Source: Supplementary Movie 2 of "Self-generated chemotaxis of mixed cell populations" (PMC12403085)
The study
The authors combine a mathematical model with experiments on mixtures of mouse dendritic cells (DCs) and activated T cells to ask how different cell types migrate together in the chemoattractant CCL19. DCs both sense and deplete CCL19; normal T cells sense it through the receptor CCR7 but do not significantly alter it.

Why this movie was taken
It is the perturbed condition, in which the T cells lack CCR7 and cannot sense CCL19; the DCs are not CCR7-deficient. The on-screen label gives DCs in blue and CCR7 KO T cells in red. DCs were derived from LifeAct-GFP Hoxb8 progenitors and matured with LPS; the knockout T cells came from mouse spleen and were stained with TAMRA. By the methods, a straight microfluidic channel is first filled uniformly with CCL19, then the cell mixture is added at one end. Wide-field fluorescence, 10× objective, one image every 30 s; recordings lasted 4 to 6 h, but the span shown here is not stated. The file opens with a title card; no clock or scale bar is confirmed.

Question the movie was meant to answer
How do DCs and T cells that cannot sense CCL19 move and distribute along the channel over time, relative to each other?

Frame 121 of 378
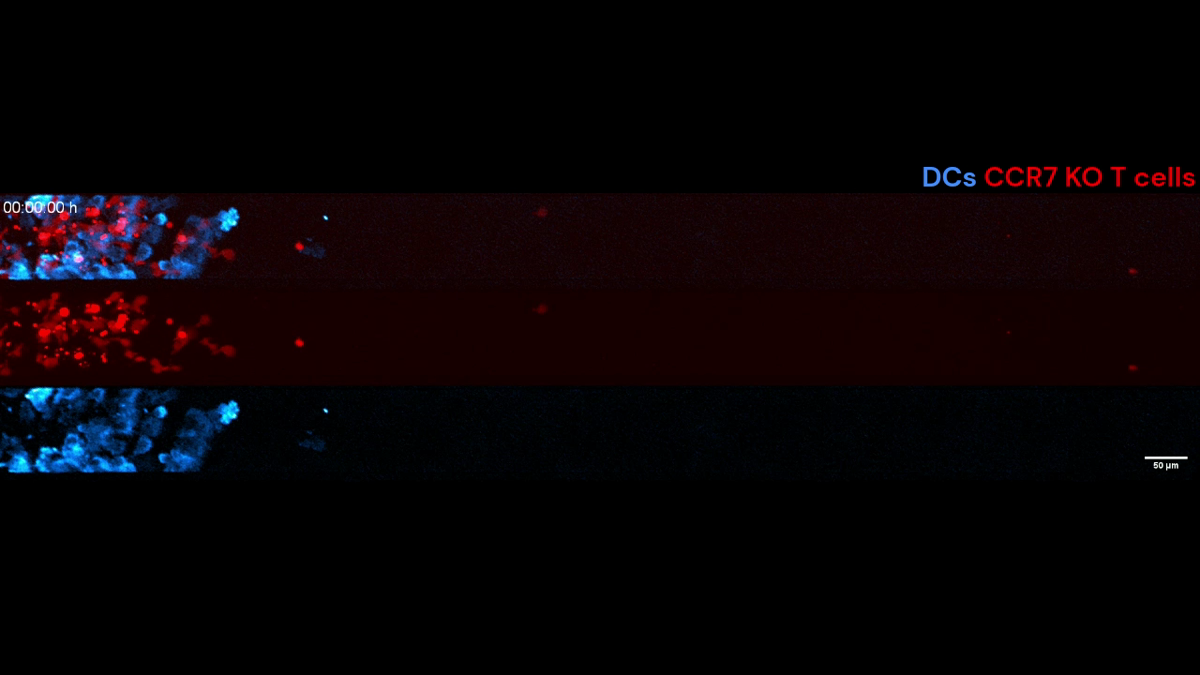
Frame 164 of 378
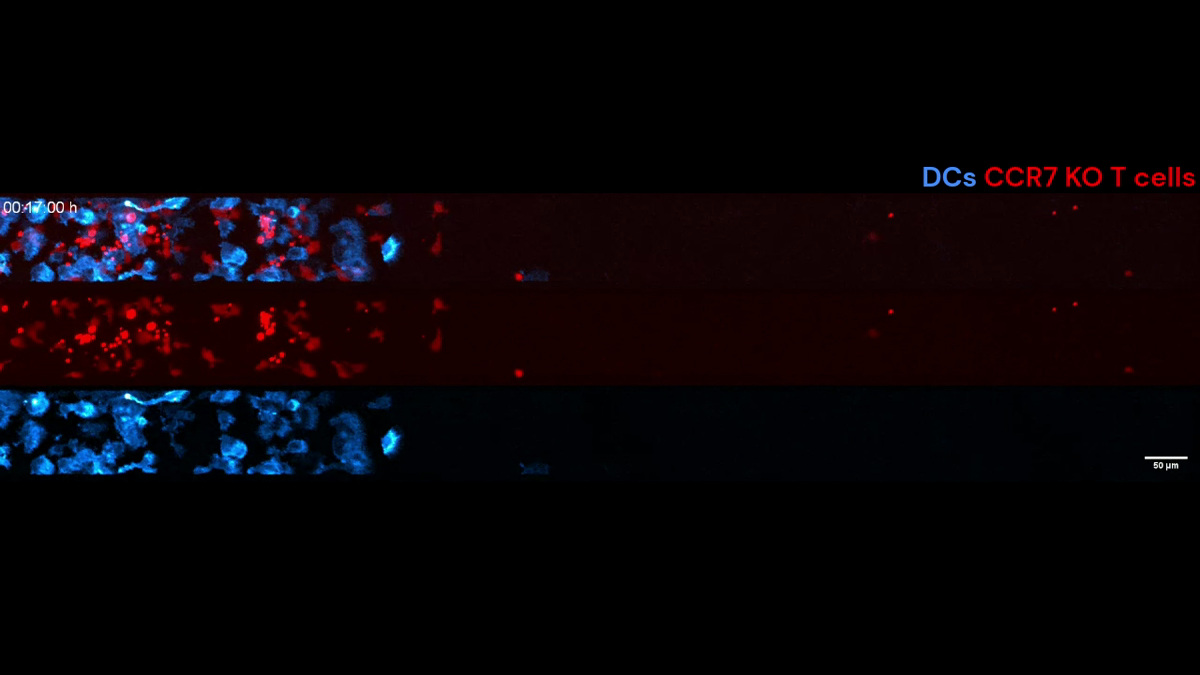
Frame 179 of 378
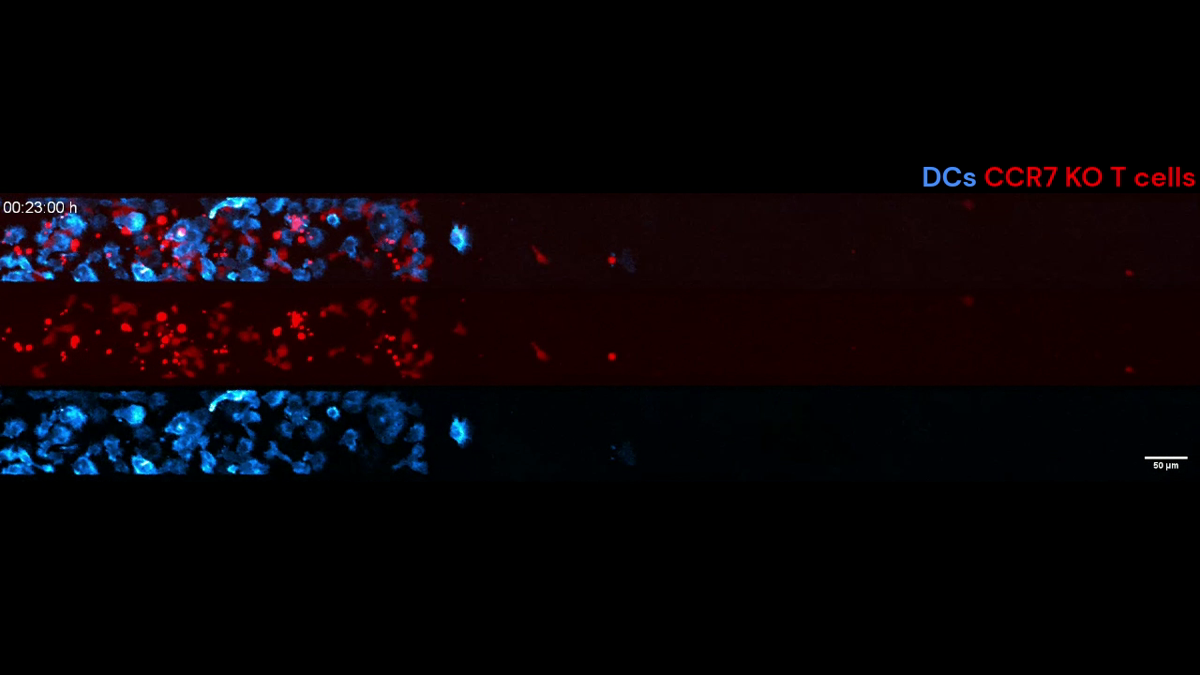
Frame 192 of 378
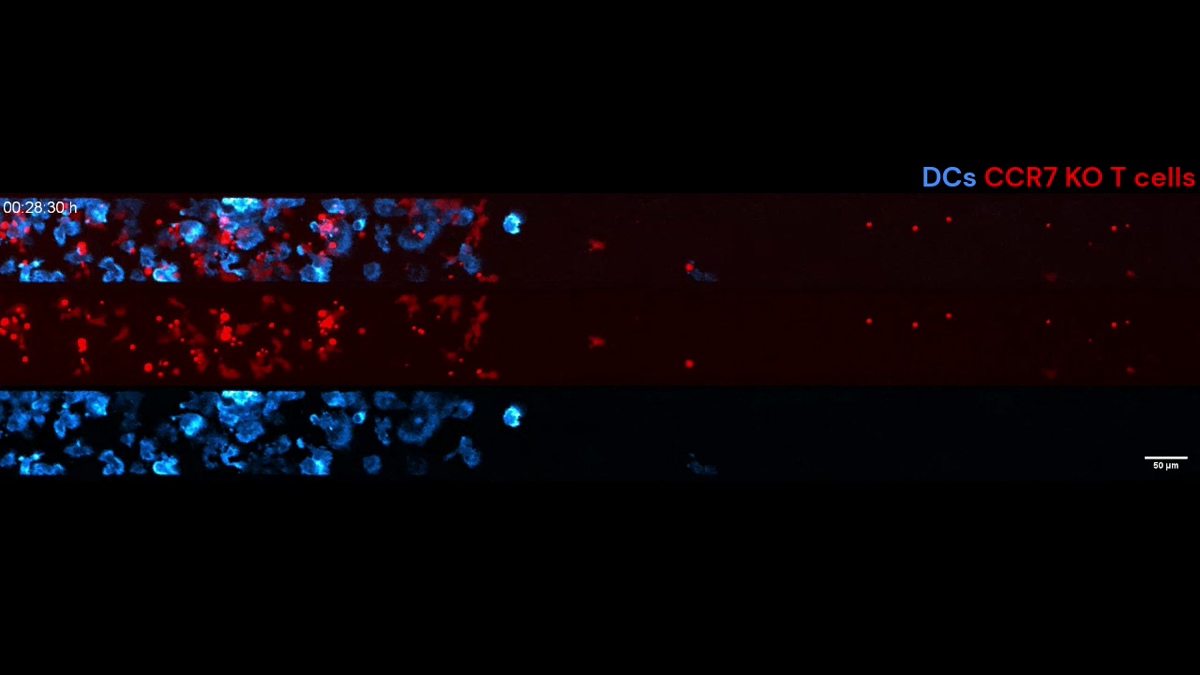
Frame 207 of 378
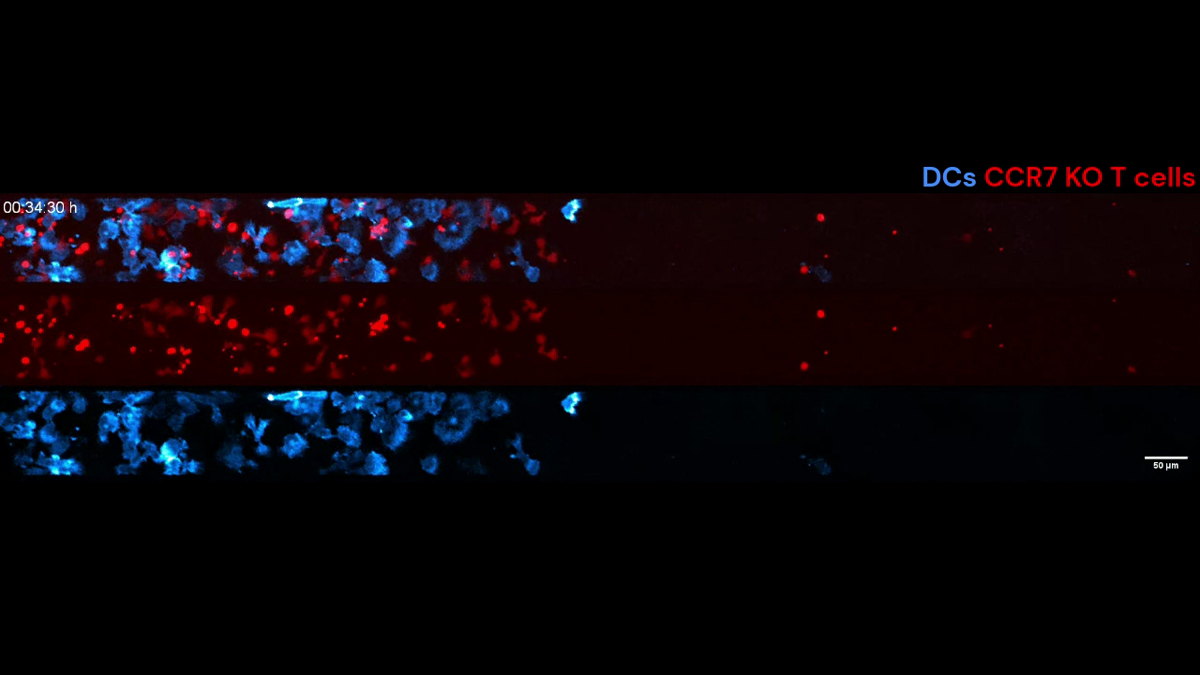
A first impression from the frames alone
Residual forward flow is about ten times faster than the cells and could reshape or even create the CCL19 gradient. Seen: a small LifeAct-positive particle ahead of the pack travels roughly 400 µm in the first 4.5 min and over 500 µm in the next 4.5 min (about 90-125 µm/min). New particles keep appearing ahead for much of the movie, while dendritic cells move at about 10 µm/min. Established: at this speed, over hundreds of µm, advection should rival or exceed diffusion of a small protein (of order 100 µm²/s). Inference: the notes used flow only to ask whether cells were swept along, but it matters more for the chemokine. Fluid passing through a depleting crowd would carry CCL19-poor medium ahead of the cells and flatten or invert the self-made gradient. If the loading medium lacked CCL19, inflow alone would make a gradient rising forward without any depletion. Either case changes what the persistent dendritic-cell heading means.

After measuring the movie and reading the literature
Hidden fluid flow in a supposedly still channel
In this one recording, loose specks show liquid streaming past the cells at roughly ten times the cells' own speed, enough in theory to alter the chemical gradient the cells are thought to make, although no chemical was imaged and the dendritic cells kept nearly the same speed whether the stream was strong or weak.

In this experiment dendritic cells (DCs) enter a shallow channel filled with CCL19 and are thought to steer by eating the chemokine and following the gradient this leaves. That idea assumes still fluid. No chemokine, bead or flow-reversal control exists here, so any effect on the gradient is untested; what can be tested is whether fluid moved and whether DC speed followed it.

Fluid moved. One LifeAct speck covers 401 µm in 4.5 min and about 540 µm in the next 4.5. Specks of both colours pulse together: three or more agree on a forward step in 34 of 189 half-minute intervals and on a backward step in none, with 1.5 expected by chance. Median speed in the 66 measurable intervals is 149 µm/min, with lulls near 40. Specks are dense to about 63 min; one later interval, at 69 min, shows about 300 µm/min. The likely cause, not tested, is a pressure head from adding 2 µl of cells to one reservoir.

DC speed did not follow it. The front advances at 9-12 µm/min in five of five time blocks, slightly slower in strong flow (10.8) than weak (13.1). One lone leading DC moves at 17 µm/min in both. One CCR7-knockout T cell crawls about 200 µm upstream against flow averaging 197 µm/min. So cells are not simply carried, and fast coupling to flow is unlikely. Lulls of minutes are a weak test of slower chemical effects.

What flow should do to CCL19 is inferred. With the paper's diffusivity, a simple model gives a flattened or slightly reversed gradient at the front by 15-30 min for 100 µm/min of CCL19-bearing inflow, at three of three uptake rates; 50 µm/min acts much more slowly and 10 µm/min does no harm. CCL19-free inflow makes a steep forward relative gradient, but at 100 µm/min dilutes attractant below 0.1% by 30 min. Thus flow could reshape or create the gradient, as the first reader proposed; that it did is not shown.

Movies 1 and 3 show no coherent drift. Injected specks are only partly recovered, and debris-free channels would hide flow, so the wild-type data cannot be judged.

The paper's text, supplement text, Fig. 3 and Fig. S7 describe no fluid flow. Fig. S7B appears to show this recording with a bright dot ahead of the pack. The nearest paper opened, PMC7617951, already shows that flow flattens CCL19 gradients. What remains new is modest: measured, unreported flow in one self-generated-gradient recording.

Decisive test: beads plus labelled CCL19, with reservoirs balanced, sealed and reversed.

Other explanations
1. Self-propelled motion or linking errors: rejected; >=3-speck agreement 34 forward, 0 backward, null 1.5. About 2%.
2. Stage drift or spliced frames: rejected; a stuck body stays at 1318 µm. About 1%.
3. Thin-layer or start-up burst only: unlikely; stated height 4.5 µm, no midline dependence, flow still measured to 63 min and once at 69 min. Depth was not measured. About 5%.
4. Flow present but irrelevant, DC depletion still guides: for, steady DC front over 5 of 5 blocks and lone-DC speed independent of flow; also 10-50 µm/min flow leaves a forward gradient for a while in the model. Against, 100 µm/min removes it in 3 of 3 uptake rates unless uptake or retention is local. About 45%.
5. DC heading set mainly by a flow-made gradient from CCL19-free inflow: for, steep forward log-gradient in the model, workable concentrations at 50 µm/min for 45 min or more; against, collapse at 100 µm/min, and time since loading and inlet CCL19 are unknown. About 15-20%.
6. Non-chemical guidance (pressure, flow sensing, crowding): not tested; one lone DC 100-400 µm ahead argues against crowding. The KO T cell that turned upstream shows motion is possible both ways. About 15%.
7. Cell-driven flow: a crawling plug cannot push fluid ten times faster than itself (inference). About 2%.

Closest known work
NEAREST: PMC7617951 (opened at passages): CCL19 gradients under controlled flow in a collagen gel; states that advection shapes soluble gradients and that profiles at |Pe| above 10 are almost flat. Same: CCL19, physics, speeds about 1 µm/s. Different: imposed gradient, gel, deliberate flow. What is left as new: only the measurement of unreported flow in a self-generated CCL19 channel assay.
PMC11495937 (opened at passages): flow in tight channels turns some cells upstream, less so with a chemical gradient; says channels filled with cells have no flow. Different: cells and imposed pressure.
PMC7066204 (opened by word search): robustness of self-generated gradients; no match for flow, convection, advect, perfus, mixing.
Abstract only: PMC5874059 (flow advects cAMP past Dictyostelium), PMC10995429 (flow-biased autologous chemotaxis model), PMC8289190 (flow-free gradient generator), PMC4794234 (self-generated-gradient theory).
The device paper (ref. 8) was not found in the searchable set and was not read.

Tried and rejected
AGAINST MY READING: DC front speed is slightly lower, not higher, in strong flow (10.8 vs 13.1 µm/min; lag-zero rho -0.33, swinging between -0.34 and 0.18 over lags in autocorrelated data). Lone DC speed is independent of flow. 9 intervals show backward agreement and 18.4 of >=2 agreements are expected by chance. Specks are slightly slower downstream. Slow flow (10 µm/min, and 50 µm/min early) leaves the forward gradient in the model. No drift in Movies 1 and 3.
DISCARDED: first KO T track lost after about 23 min, so its rho of 0.38 with flow (p 0.04; if real it would mean some carrying of that cell) is not relied on; failed second track; whole-window backward fit of -7.9 µm/min, which jumped to another object after 39 min; speck injection without the area filter, redone in a check.
NOT ATTRIBUTED: half-max DC front 11.0 in Movie 2 versus 4.5 µm/min in Movie 1; packing differs (0.44 vs 0.96) and n is one each.

